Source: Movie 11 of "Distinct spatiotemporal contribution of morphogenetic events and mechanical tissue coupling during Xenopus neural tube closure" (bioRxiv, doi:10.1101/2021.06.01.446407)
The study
The authors film living Xenopus laevis embryos while the neural plate, a flat epithelial sheet, becomes the neural tube. They track single cells and disturb the process with morpholinos and light-uncaged ATP, to ask what cell behaviours in the plate and the neighbouring surface ectoderm contribute, where and when.

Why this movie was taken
It is a close-up, high time-resolution view of the caudal neural plate; no morpholino or drug treatment is stated for it. Cyan is Prickle2, a planar cell polarity protein that also marks cell junctions; yellow is a utrophin (Utr) reporter of F-actin. The caption calls it Utr-GFP, but the methods list Utrophin-RFP and Prickle2-GFP. Single panel, confocal, 40X objective, 30 s between time points, from about stage 12.5 to stage 16. Many frames in the file are repeats. No clock or scale bar is visible; the embryo's axes are not labelled.

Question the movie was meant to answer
How do cell neighbours, apical cell area and the actin signal change in the caudal neural plate over this period, and how are any such changes related in time?

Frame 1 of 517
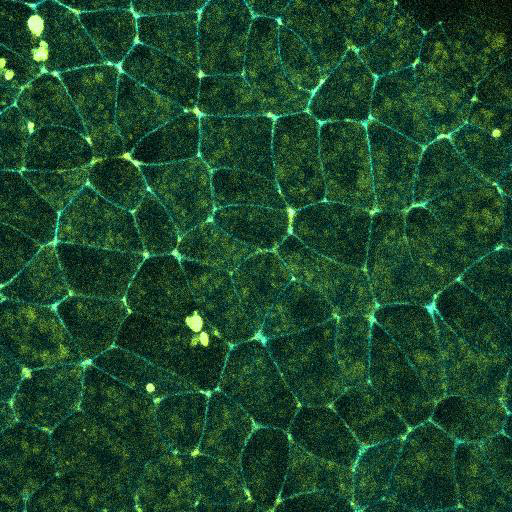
The caudal neural plate is a polarised epithelium, and here we look at the superficial cells' apical faces, sealed edge to edge by adherens and tight junctions. Beneath each apex lies an actomyosin cortex, part along the junctions and part spanning the medial surface. In vertebrate neural plates generally, planar polarity proteins such as Prickle2 help direct myosin to selected junctions, whose shortening lets neighbours exchange and the tissue narrow and lengthen. Contraction of the medial network instead shrinks apices, helping the sheet bend. The movie asks whether these two behaviours coincide or follow one another here, and when actin builds up relative to each.

At about stage 12.5 the cells have not visibly constricted: their apices are broad, fairly flat-sided polygons of mixed size, packed without an obvious common elongation. The Utr reporter shows only faint, mottled F-actin across the apices, varying modestly from cell to cell, so no strong medial network has assembled. Prickle2 outlines every cell but is uneven, concentrating at vertices and on a few short junctions, where Utr is also high. Those short, enriched contacts are probably under tension and are candidates for shrinking, but a single frame cannot show whether they are shortening or growing.

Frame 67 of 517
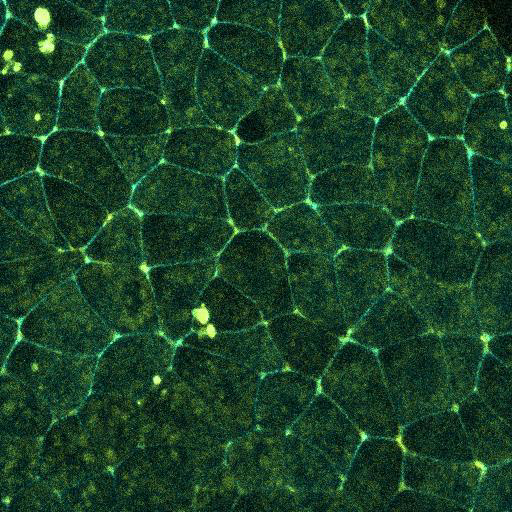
The plate is rearranging its contacts without constricting, and one cell divides. Just above the bright particles, several corners that almost met at a point have separated steadily, and the contact running away from that point between two cells has grown several-fold. This resembles the late, growth phase of a neighbour exchange, although the contact that would have been lost was not seen. At the particles themselves, a large dark cell pinches into two dark cells within about the first ten minutes, with an actin-rich spot at one end of the waist. This is most likely cytokinesis, so some of the new contacts here come from division.

A short contact rich in Prickle2 and Utr nearly doubled in length, and another held its length or grew. This weakens my suggestion that such contacts were about to shrink; a young contact may also be bright. The growing contact above the particles becomes less enriched as it lengthens. At least one other cell edge shortened by about a third, so remodelling is mixed.

Medial Utr remains faint, so remodelling precedes any clear apical actin build-up. The cells slide together by more than a cell width past the nearly stationary particles, perhaps through tissue flow, perhaps through embryo rotation.

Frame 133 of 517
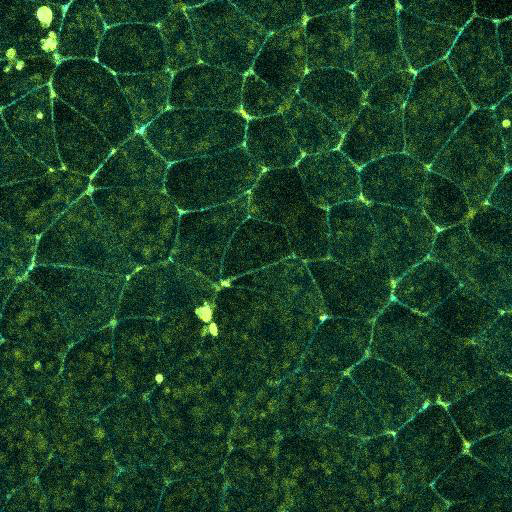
Neighbour exchange is now caught in both of its phases, while apices stay broad. Left of the plate's centre, a short Prickle2-rich contact between two large cells shrinks steadily until their corners merge into one bright vertex, where four cells now meet. No new contact has yet opened there, so this exchange is unfinished. The adjacent short contact meanwhile lengthens about threefold.

One cell further down, a four-way vertex resolves: two cells formerly touching only at that corner build a growing contact, pushing the other pair apart. Short contacts of both kinds look bright, but this growing one loses Utr and some Prickle2 as it lengthens. That agrees with earlier imaging of the Xenopus neural plate, where Prickle2 accumulates at shrinking junctions and falls at growing ones [PMC6115189]. Junctional actomyosin probably drives the shrinkage, but myosin is not labelled.

Cells also divide. On the right flank, a cell splits across an actin-rich furrow late in the interval, and a second cell near the upper centre is starting to pinch at its end. Their smaller apices should not be mistaken for constriction.

No undividing apex I can follow clearly constricts, and medial Utr remains faint, so intercalation is still proceeding without an apical actin build-up.

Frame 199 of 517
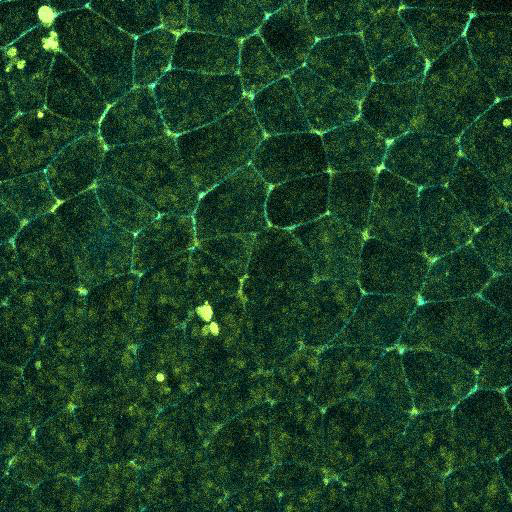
The plate keeps exchanging neighbours while several of its cells divide. The merged four-cell vertex from the last note stays closed for roughly the first part of this interval, then opens: the large pale cell below it gains a short, lengthening contact with a cell it had met only at that corner.

Division is the most conspicuous event. Near the centre, a dark, waisted cell pinches into two dark cells, with F-actin concentrated transiently at the pinch. The division that was starting near the upper centre completes. Above the bright particles, another cell splits across a bright Utr furrow. The large pale cell itself divides late in the interval, giving an oval upper daughter and a lens-shaped lower one. Its furrow draws the neighbours on either side toward each other until the sisters meet at little more than a vertex bright in Utr and Prickle2. A further, dimmer cell to the right of the particles probably divides too. These are most likely cytokineses powered by actomyosin rings.

Division therefore remakes contacts alongside true exchanges, and daughters' smaller apices should not be mistaken for constriction. Medial Utr remains faint, so no sustained apical actin build-up has begun.

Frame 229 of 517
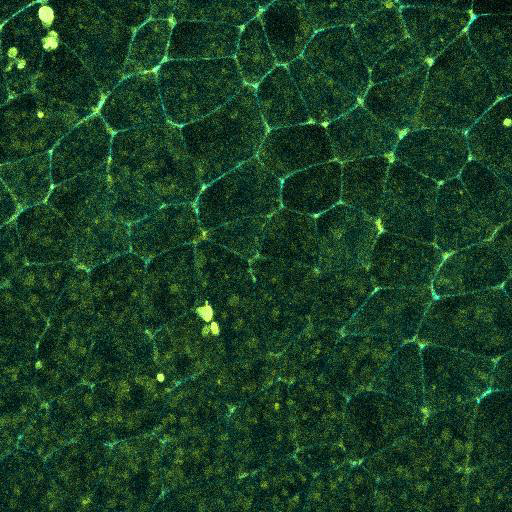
The plate is still exchanging neighbours rather than constricting, and recent divisions feed into that exchange. Below the oval daughter on the left, the bright vertex left by the furrow resolves: the two cells drawn together there build a new contact that grows to roughly twice its starting length and separates the oval cell from its sister. Sisters therefore need not stay neighbours.

At the oval cell's other end, its contact with its upper neighbour lengthens steadily. That neighbour's adjoining edge shortens by about a third or more while Utr and Prickle2 become more concentrated along it. The edge has not collapsed, so no exchange is complete there. As it shrinks, the kinked boundary above both cells straightens into a nearly continuous line several cells long. This suggests that tension is shared along it, probably by junctional actomyosin, although collective stretching of the sheet could do the same.

The two dark daughters near the centre remain separate, supporting division. The followed apices hold their area, and medial Utr stays faint and mottled. Junctional remodelling still precedes any sustained apical actin build-up, though the plate's dim lower region is too poorly resolved to judge.

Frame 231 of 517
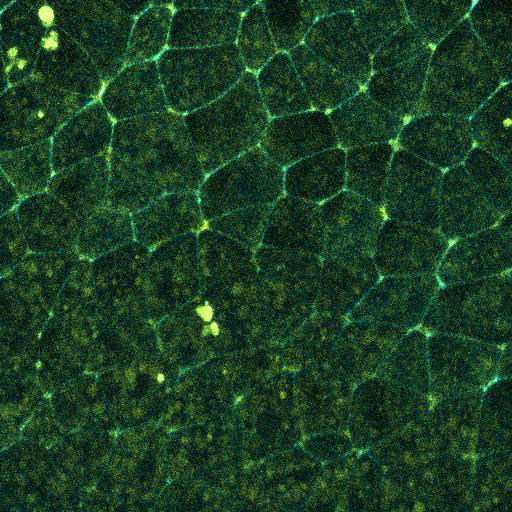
The whole field jumps as one connected sheet in this one-minute step, without completing a neighbour exchange. Cells in the upper, central and lower regions all shift together by roughly a fifth of a cell width past the stationary particles, many times faster than their drift just before. Tissue flow would not switch on so abruptly or so uniformly, so the embryo has most likely twitched or rotated beneath the particles. The cells keep the same neighbours, which shows that their junctions carry the displacement without slipping. It is not evidence of intercalation.

The short contacts rich in Utr and Prickle2 hold their lengths within measurement error, although the motion blurs the junctions. The exchanges seen earlier therefore unfold over many minutes, and local enrichment does not mean immediate collapse. Apices keep their area and medial Utr stays faint and mottled, so neither constriction nor a sustained apical actin build-up has begun in these cells.

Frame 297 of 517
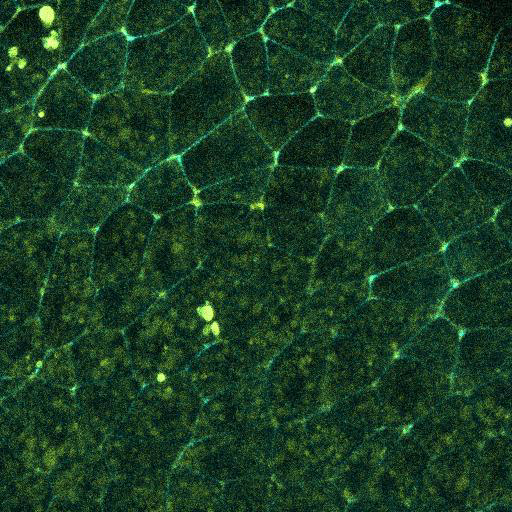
The plate converts several shrinking contacts into new ones while its apices stay broad. In the upper left, a short, Prickle2- and Utr-rich contact between two large cells collapses to one bright four-cell vertex by mid-interval, then barely begins to open. The small cell below this vertex shortens another contact, on its left side, by about half.

Just below that cell, another cell divides in the first few minutes: an actin-rich furrow appears across it and leaves a dark, triangular daughter and a paler lower one. Above them, at an actin-rich point where about five cells meet, a short new contact opens and brings the small cell against a thin neighbour. Such linked changes around one cell suggest small-scale rosette resolution, here mixed with division.

The edges above the small cell align into a brighter, nearly straight line several cells long, strengthening the case for shared junctional tension, though myosin is unseen. The small cell's apex shrinks only slightly, while the lower dark daughter's holds or widens. F-actin brightens at some vertices and in one late streak, but medial Utr stays mottled: no sustained constriction or apical actin build-up has begun.

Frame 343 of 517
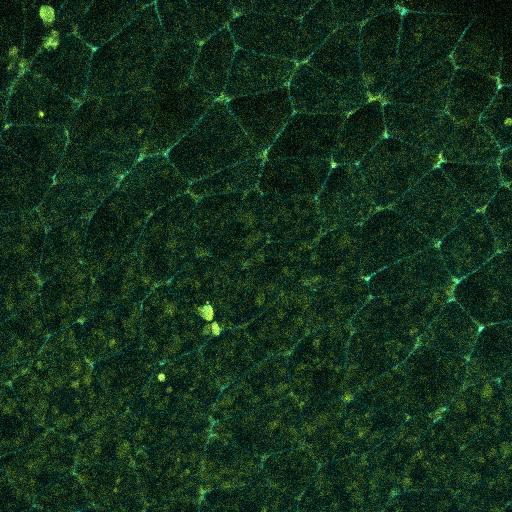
The plate keeps intercalating by shrinking several contacts in parallel, still without constriction. Beside the cell with the small bright particle, a contact bordering the large mottled cell shortens steadily to about a third of its length, bringing its two vertices almost together. The narrow cell above the upper presumed daughter nearly loses their shared contact as its ends converge on a bright vertex. On the plate's right flank, a Prickle2-rich contact halves while an adjoining one lengthens. None has clearly resolved, so these are shrinking phases of probable exchanges.

The small cell at the earlier rosette roughly keeps its apical area, so its slight shrinkage was not the start of sustained constriction. Its new corner contact persists and grows only modestly.

The earlier Utr streak condenses into a persistent actin-rich focus at a junction beside a dark cell, probably a local junctional contraction. Medial Utr remains mottled. The final dimming also affects stationary particles, so it does not indicate actin loss.

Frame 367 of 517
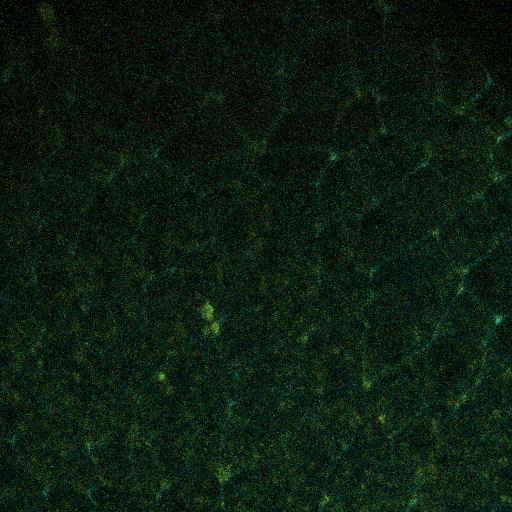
The plate goes on remodelling where its junctions can still be resolved, with no completed neighbour exchange and no clear constriction. On the right flank, two kinked boundaries running beside one broad cell straighten into smoother, multi-junction lines, again suggesting shared tension. The short contact capped by two bright vertices above that cell persists at about the same length, while an adjoining edge lengthens slightly. Shrinkage there is therefore slow or stalled.

The cells do not all move together: those lower in the plate shift farther past the stationary particles than those near the centre, and in a partly different direction. Some deformation of the sheet is likely, beyond simple embryo rotation, although tilt or curvature could contribute.

Prickle2, Utr and the particles all fade progressively, most strongly in the upper plate. That points to focus drift or signal loss, not F-actin disassembly. No apical actin build-up is visible, but a modest one could now be missed, and the probable exchanges in the upper plate cannot be followed to resolution.

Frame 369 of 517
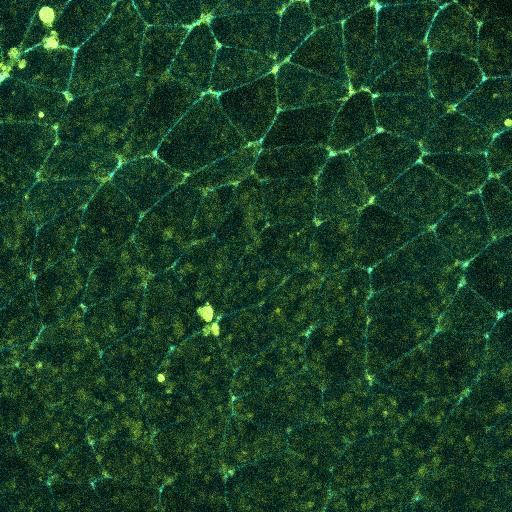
The plate shows no new remodelling here. Its junctions and F-actin were intact during the apparent loss, because Prickle2, Utr and the stationary particles all return together in one step, too abruptly for cells to rebuild a cortex; the focus was most likely reset. Landmark vertices visible on both sides of that step keep their arrangement, and the right flank's short contact between two bright vertices holds its length over this minute.

The restored view also fills the gap I left open: apices in the upper plate are still broad polygons, and medial Utr is mottled and uneven between cells, with the strongest signal at vertices and short junctions. No clear constriction or apical actin build-up had gone unseen. Oblique boundaries still run nearly straight across several cells, consistent with shared tension.

The upper plate had faded most, so the sheet was probably tilted or moving in depth. The uneven sliding does not depend on that: upper and lower cells were already moving in opposite sideways directions long before the signal faded, so real deformation of the sheet remains the better explanation.

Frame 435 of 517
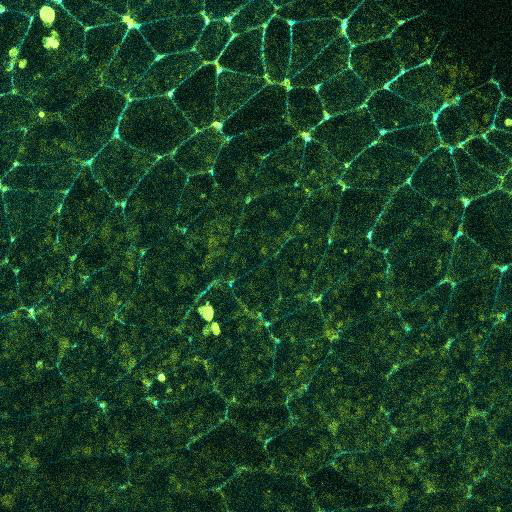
The plate keeps exchanging neighbours, and for the first time several upper-plate apices become clearly smaller. The large dark cell, its dark neighbour and the small dark cell nearer the right flank each lose roughly a quarter of their visible area, and a paler cell on that flank loses more. This may be early constriction overlapping with intercalation, but the sheet is curving out of focus at the upper right, so foreshortening could explain part of it.

The small dark cell's lower contact collapses into a persistent, actin-rich vertex. Farther right, another short contact shrinks to a point and then seems to reopen. The large dark cell's short upper contact grows more than threefold, and the flank contact I called stalled lengthens about twofold, so it is a growing one.

Utr and Prickle2 strengthen together along upper-plate junctions, especially one arched boundary near the curve. Better focus could contribute. Medial Utr does not clearly rise in the shrinking cells, so any constriction lacks an obvious medial actin build-up so far.

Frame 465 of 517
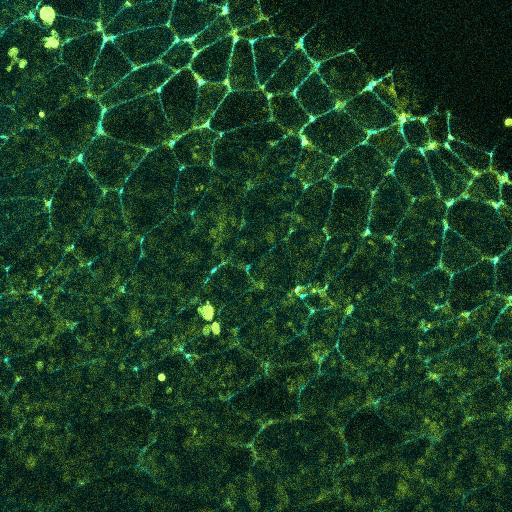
The upper plate now seems to combine constriction with continuing intercalation. The pale triangular cell beside the large dark cells loses about a third of its apex. Two small cells nearer the curved flank shrink too, and their medial Utr becomes visibly stronger than their neighbours'. This is the first local evidence of apical F-actin accumulating with shrinkage, probably through medial actomyosin. It is patchy: the large dark cell beside the triangular one changes shape but roughly keeps its area.

That dark cell's contact with the narrow cell above nearly doubles again, so the exchange keeps extending while its neighbour shrinks. Junctional Utr and Prickle2 also strengthen across the upper plate. The sheet curves farther out of focus at the flank, so foreshortening may exaggerate shrinkage and brightening there, but it explains the triangular cell less well.

Lower in the plate, an actin-rich contact appears early and persists around a small loop, perhaps a local contraction or a division. Apices there remain broad where resolvable, so any constriction is not yet plate-wide.

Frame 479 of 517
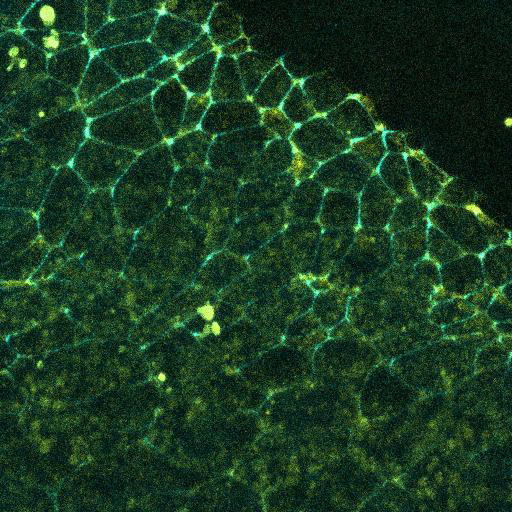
Individual upper-plate cells are now constricting strongly, each with its own apical F-actin build-up. The pale cell below the large dark one near the curved flank shrinks steadily over these few minutes to well under half its former apex. Its medial Utr rises over the same steps until it is among the brightest apices, so actin gain and shrinkage here look simultaneous. The small cell above it and the triangular cell follow the same course, supporting constriction there over foreshortening. The stationary particles do not brighten, and larger neighbours stay dark and broad, so neither a general signal gain nor tilt explains this. Medial actomyosin probably pulls each apex inward, cell by cell.

In the upper group of cells, one small apex flattens to a sliver. The intense Utr focus at the plate's visible edge may be another constricting cell, but steep curvature makes it ambiguous.

No neighbour exchange clearly completes, and lower apices stay broad with mottled Utr, so constriction remains regional and asynchronous.

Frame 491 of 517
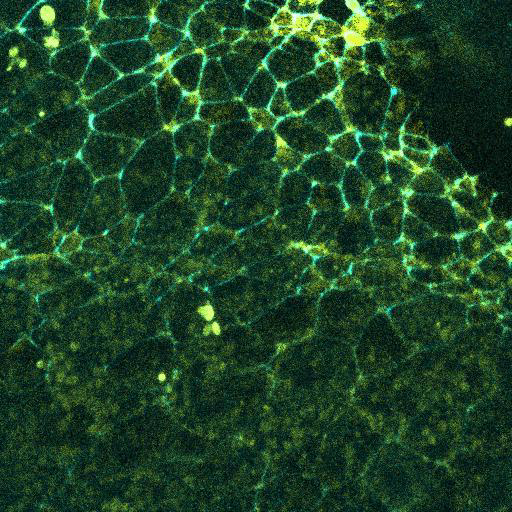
Apical constriction is more advanced than the visible cells had suggested. A late, single-step change, most likely a refocus, exposes plate beyond the curved edge. There, a cluster of very small apices has intense medial Utr. The stationary particles look unchanged, and large cells beside the cluster stay dark, so the signal is cell-specific. These cells must have constricted out of view, so the first actin build-up I noted may not have been the plate's earliest. The exposed flank mixes bright, small apices with broad ones, supporting asynchronous constriction.

Before that step, cells lower in the plate move steadily toward the upper plate, farther than the upper cells move. The intervening band narrows, and a small cell below the actin-rich loop flattens. Pull from constricting cells could cause this, but bending or tilt could too.

The pale cells that shrank earlier stay small and Utr-rich, so that constriction is held rather than pulsing open. No neighbour exchange clearly completes.

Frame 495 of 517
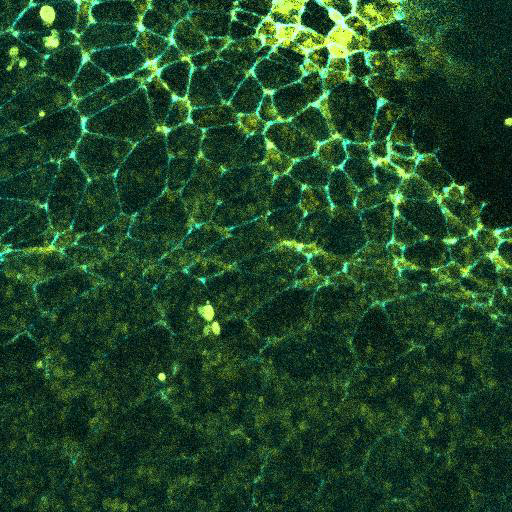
The plate is compressing across its middle while constricted and unconstricted cells stay intermingled. In most steps the lower cells and the band advance toward the upper plate, whose interior barely moves to meet them relative to the stationary particles, so the band between narrows. One abrupt step near the end carries nearly the whole field the other way; that is probably an embryo shift rather than upper cells pushing down. Upper and flank cells also slide sideways several times farther than the central lower cells, so the sheet is shearing as well as shortening. Bending toward or away from the focal plane could still contribute.

This movement brings more of the constricted cluster into view, where small apices with intense medial Utr sit directly against dark ones. That patchwork supports cell-by-cell activation of medial actomyosin. In the upper plate's interior, a small cell left of a dark oval one narrows by roughly a fifth as its medial Utr rises modestly, possibly an early constriction. The narrow loop at the flank also shrinks, but foreshortening is harder to exclude there.

The large dark cells stay broad, and no neighbour exchange clearly completes in these two minutes.

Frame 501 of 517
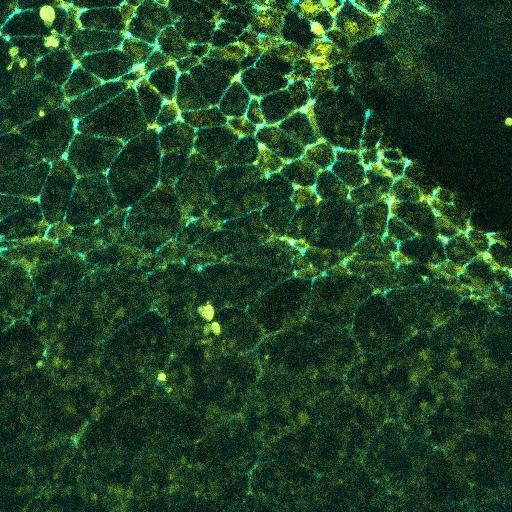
The plate keeps shortening across its middle, with no clearly completed neighbour exchange in these three minutes. Lower cells and the band move toward the upper plate past stationary particles, while the constricted cluster moves the opposite way and the flank slides mainly sideways. The boundary running down from the bright multi-cell vertex near the flank shortens slightly along this direction, which fits compression of the band, although tilt could contribute.

The constricted cluster's Utr signal drops steadily, but its Prickle2 outlines blur with it and the broad dark cell beside it loses its outer edge. The flank is therefore probably curving out of focus, so this is not good evidence of actin disassembly or relaxation.

Where focus holds, small Utr-rich cells in the upper plate's interior stay small beside broad dark neighbours, again suggesting held rather than pulsing constriction. The actin-rich contacts bordering the narrowing band also dim, possibly as the tissue there sinks; a forming fold remains a guess.

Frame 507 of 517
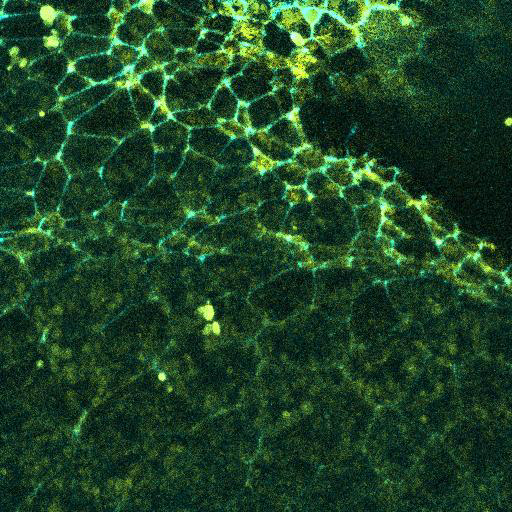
The plate continues to shorten across its middle, and part of that compression now lies within the upper plate. Its outermost cells advance toward the lower plate past the stationary particles, while cells bordering the band hardly advance. Lower cells still approach from the other side. Neighbouring cells absorb this without a clearly completed exchange.

More of the constricted cluster moves into view, with strong medial Utr and very bright junctional Utr and Prickle2. Both had dimmed together before, so their return supports a focus change then, not actin loss. Dark apices still touch Utr-rich ones, consistent with cell-by-cell contraction, probably by medial actomyosin.

Several small flank cells flatten toward the curved edge, but an adjacent junction fades there as tissue leaves the focal plane, so foreshortening may explain much of this. Just inside, one small Utr-rich cell stays small or shrinks slightly beside a broad dark neighbour. Constriction therefore remains patchy, and whether it drives the tissue shortening is still an inference.

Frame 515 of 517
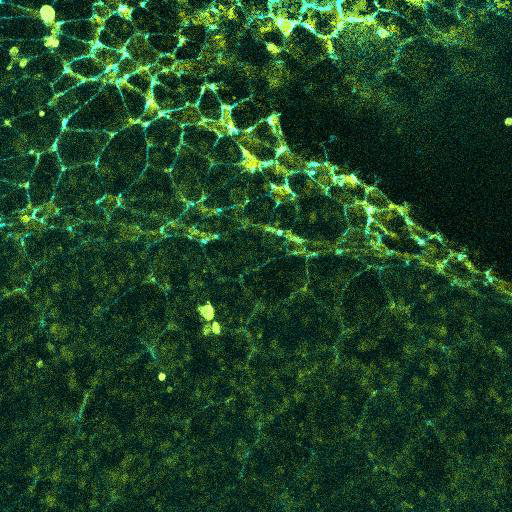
The plate is compressing along two directions while constriction stays patchy. Lower cells and those bordering the band keep advancing toward the upper plate past the stationary particles. Upper cells now barely move back toward them, so the tissue between shortens. Flank cells also slide inward about one and a half times as far as the interior cells they push against, narrowing the cells between, although foreshortening at the curved edge exaggerates this.

Above the large dark cell near the flank, one small Utr-rich cell seems to shrink further as its medial Utr brightens, consistent with apical actomyosin contraction. The dark cell stays broad.

Cells between the flank and the constricted cluster lose their outlines, yet junctions on both sides remain sharp. That tissue has probably left the focal plane through local bending, perhaps a deepening groove, rather than through uniform focus drift or actin loss. Constriction may help drive this bending, but causation is not tested here. No neighbour exchange clearly completes.

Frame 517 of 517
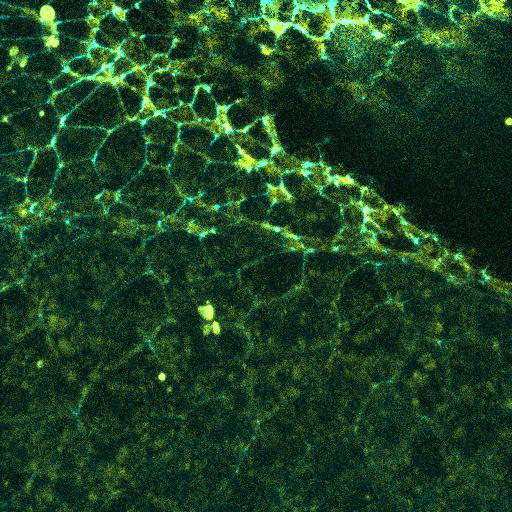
The plate ends the movie still compressing, with its constricted cells holding their small apices. In this last minute flank and interior cells slide inward at about the same rate, so the sideways squeeze between them is not measurable here. The band and the lower cells still advance toward the upper plate. The constricted cluster beyond the dark gap moves sideways faster than the flank, so that unresolved tissue narrows a little, consistent with a deepening groove, though changing tilt could contribute. The small star-shaped cell beside the large dark one keeps strong medial Utr without reopening, while its neighbour stays broad, so medial actomyosin probably sustains tension cell by cell. No neighbour exchange completes.

Across the movie, a followed group of cells first narrowed and lengthened together, by about 1.7-fold in length over two and a half hours at constant total area, as they exchanged neighbours and several cells in the plate divided. Area loss followed while extension slowed, and strong constriction, rising together with medial F-actin in individual cells, came once extension had essentially stopped. That order suggests separable behaviours but does not show that one triggers the other, and cells hidden by curvature may have constricted earlier.

